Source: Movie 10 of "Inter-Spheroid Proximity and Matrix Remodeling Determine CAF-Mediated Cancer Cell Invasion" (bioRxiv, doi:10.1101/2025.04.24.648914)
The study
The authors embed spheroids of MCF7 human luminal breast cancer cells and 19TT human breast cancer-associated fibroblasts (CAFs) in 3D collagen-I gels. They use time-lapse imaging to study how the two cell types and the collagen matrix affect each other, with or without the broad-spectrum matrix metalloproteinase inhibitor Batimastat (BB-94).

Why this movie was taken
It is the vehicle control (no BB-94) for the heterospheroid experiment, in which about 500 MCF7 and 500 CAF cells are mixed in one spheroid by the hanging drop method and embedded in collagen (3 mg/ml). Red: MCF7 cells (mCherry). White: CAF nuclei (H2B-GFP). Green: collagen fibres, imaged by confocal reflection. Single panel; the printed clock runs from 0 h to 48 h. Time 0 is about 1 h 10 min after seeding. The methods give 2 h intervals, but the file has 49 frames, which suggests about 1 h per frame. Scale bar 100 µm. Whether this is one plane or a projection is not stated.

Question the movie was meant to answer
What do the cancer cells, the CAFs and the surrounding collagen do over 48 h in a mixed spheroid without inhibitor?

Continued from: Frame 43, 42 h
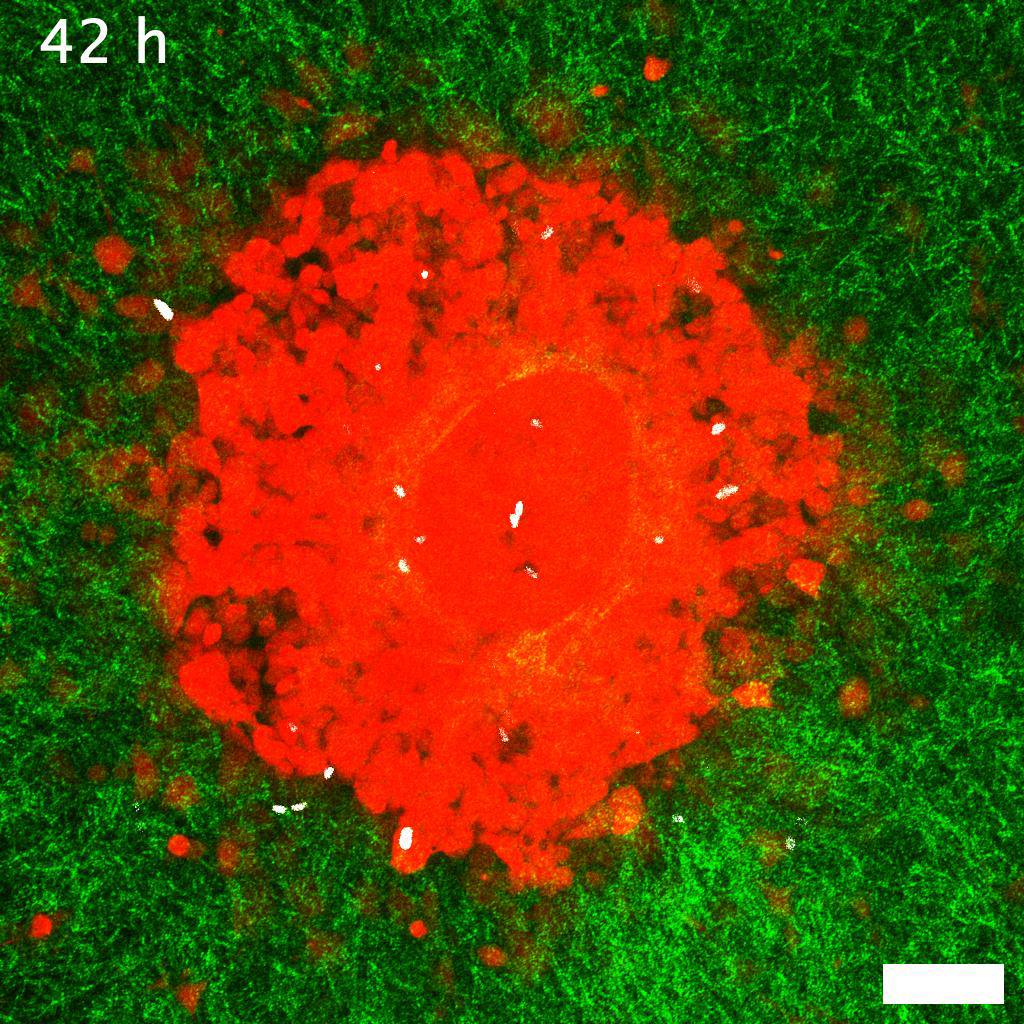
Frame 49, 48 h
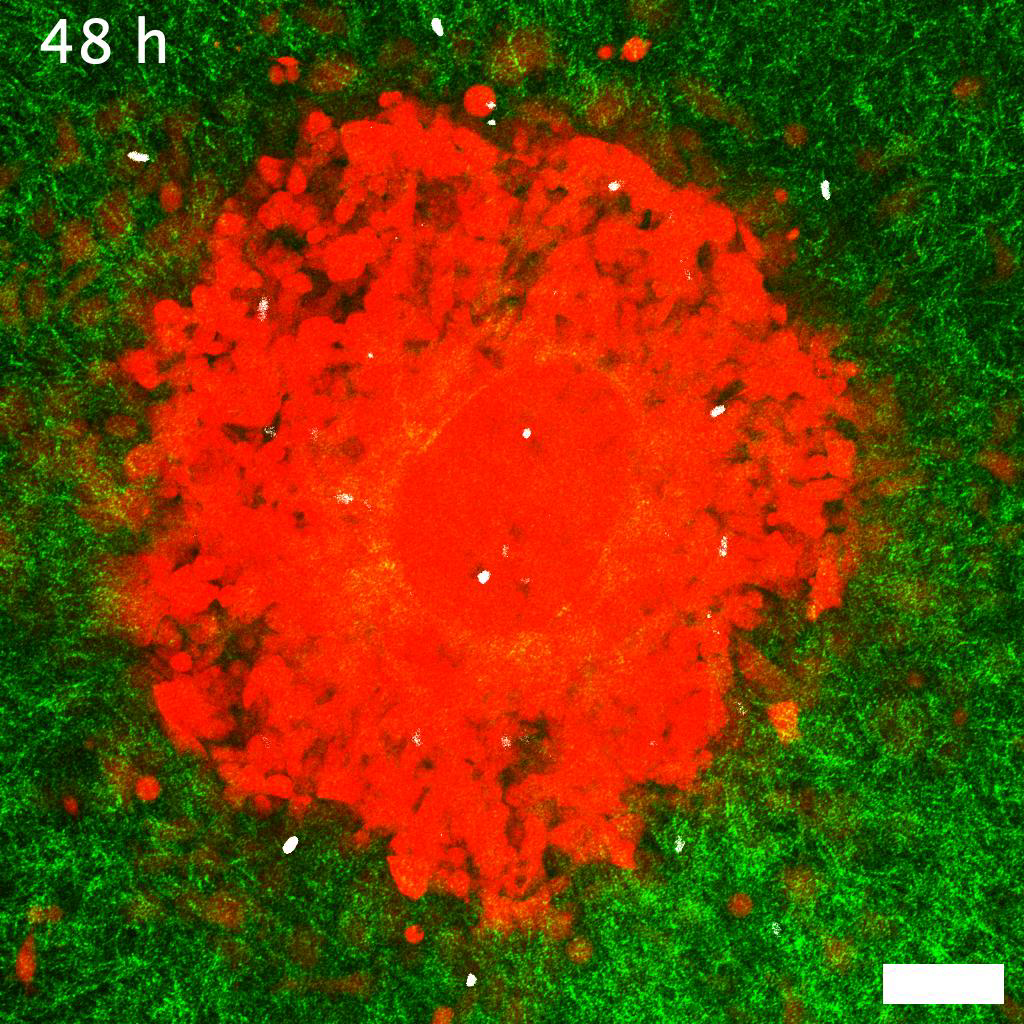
The MCF7 cells end the movie still spreading as a loosely connected zone, while CAFs move both out of and back toward it. The mass widens to about 600-690 µm, its edge still advancing on average at 4-5 µm/h. That is between four and five times the starting area, probably more spreading than division. Division does contribute: a rounded MCF7 cell outside the rim at 42 h is replaced at 43 h by two touching round cells, which then flatten. Gaps remain between outer cells, and fibre-like reflection in some suggests collagen persists there.

CAFs emerge on several sides at 46-47 h, one moving outward at about 40 µm/h. Another instead crosses the rim inward, covering roughly 120 µm by 44 h, and one enters the field at 45 h and heads toward the spheroid. The CAF in the MCF7 lobe dims and moves back about 90 µm inward after 44 h, yet the lobe continues outward, weakening my suggestion that they move together. By 48 h about nine CAF nuclei are visible outside the rim and only about three in the original core area, so the starting arrangement has largely reversed in view.

The bright collagen persists without clear further brightening beside one slow CAF, after another is lost from view at 46 h, and no lasting radial bundles form. Proteolysis may assist this invasion, but this control alone cannot separate it from traction.

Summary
This mixed spheroid shifts from a sorted, compact aggregate to a spreading, dispersing one. CAFs can grip, pull and cut collagen, while MCF7 cells are known to cohere through E-cadherin. At 0 h, most visible CAF nuclei sit in the core of a smooth MCF7 mass about 290 µm wide. One CAF enters the collagen by 6 h and returns to the rim by 18 h; it or a neighbour leaves again from 20 h. MCF7 cells extend processes from 10-12 h, spread around most of the rim by 18 h, and place separate-looking bodies about 150-170 µm beyond it by 24 h. From 25 h, CAFs escape repeatedly at roughly 30-60 µm/h, while others stall, circle or return, and some probably divide outside. The MCF7 front advances steadily at only about 4-5 µm/h, gapped but connected, reaching 600-690 µm by 48 h, between four and five times the starting area. Fibres near the spheroid lose their circumferential bias by 18-24 h. Collagen darkens patchily beside the rim, and a broad zone on one side brightens after about 27 h. Fibres align briefly behind one escaping CAF (30-32 h), but no lasting radial bundles form.

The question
Without inhibitor, MCF7 cells spread collectively and shed scattered cells, CAFs migrate individually in several directions, and collagen changes locally. The movie answers the cell behaviour clearly, through the 0, 12, 24, 36 and 48 h frames, although the depth and shape of the spreading zone remain uncertain. It answers the collagen response only partly: the loss of circumferential order is clear, but reflection also depends on fibre tilt and depth, so darkening and brightening do not prove degradation or compaction. Evidence that CAFs lead cancer cells is limited to one brief case: an MCF7 cell stretches along a CAF's fibre-aligned path at 30-32 h, then is lost. At the lobe, the CAF withdraws after 44 h while the lobe goes on. In a companion BB-94 heterospheroid (Movie 11), the mass grows only from about 290 to 360 µm and most visible CAFs stay in the core, yet some MCF7 cells still scatter and circumferential order is still lost, more slowly. That suggests proteolysis matters more for spreading and CAF exit than for rearranging fibres, but it compares single spheroids. CAF dependence needs size-matched MCF7-only spheroids; the MCF7-only movie (Movie 1) shows a smaller spheroid that expands with blunt outgrowths and little scattering.

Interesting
1. The inner disc stays about 200 µm wide from 24 to 48 h while the gapped zone grows around it. MCF7 cells may be spreading along a gel or dish surface beneath a persistent spheroid. Moderate confidence; test with z-stacks that include the glass, and spheroids embedded deeper.

2. Scattered mCherry-positive bodies, some spindle-shaped, advance without visible CAF nuclei (18-36 h), and at least one rounded cell outside the rim divides (42-43 h). They could be MCF7 cells becoming motile, or cells led by unseen CAFs. MCF7 cells do follow fibroblasts out of other mixed spheroids (PMC8375131). The pattern is clear but its cause uncertain; test with CAF membrane labelling, 3D tracking, and staining for E-cadherin, vimentin and death markers.

3. CAFs begin in the core, yet by 48 h about nine nuclei are visible outside the rim and only about three in the original core area. Collagen contact may reverse the original sorting, while MCF7 signals may attract some CAFs back. Moderate confidence in the redistribution, low in attraction; test by 3D tracking against CAF-only spheroids, and by blocking integrins or candidate chemoattractants.

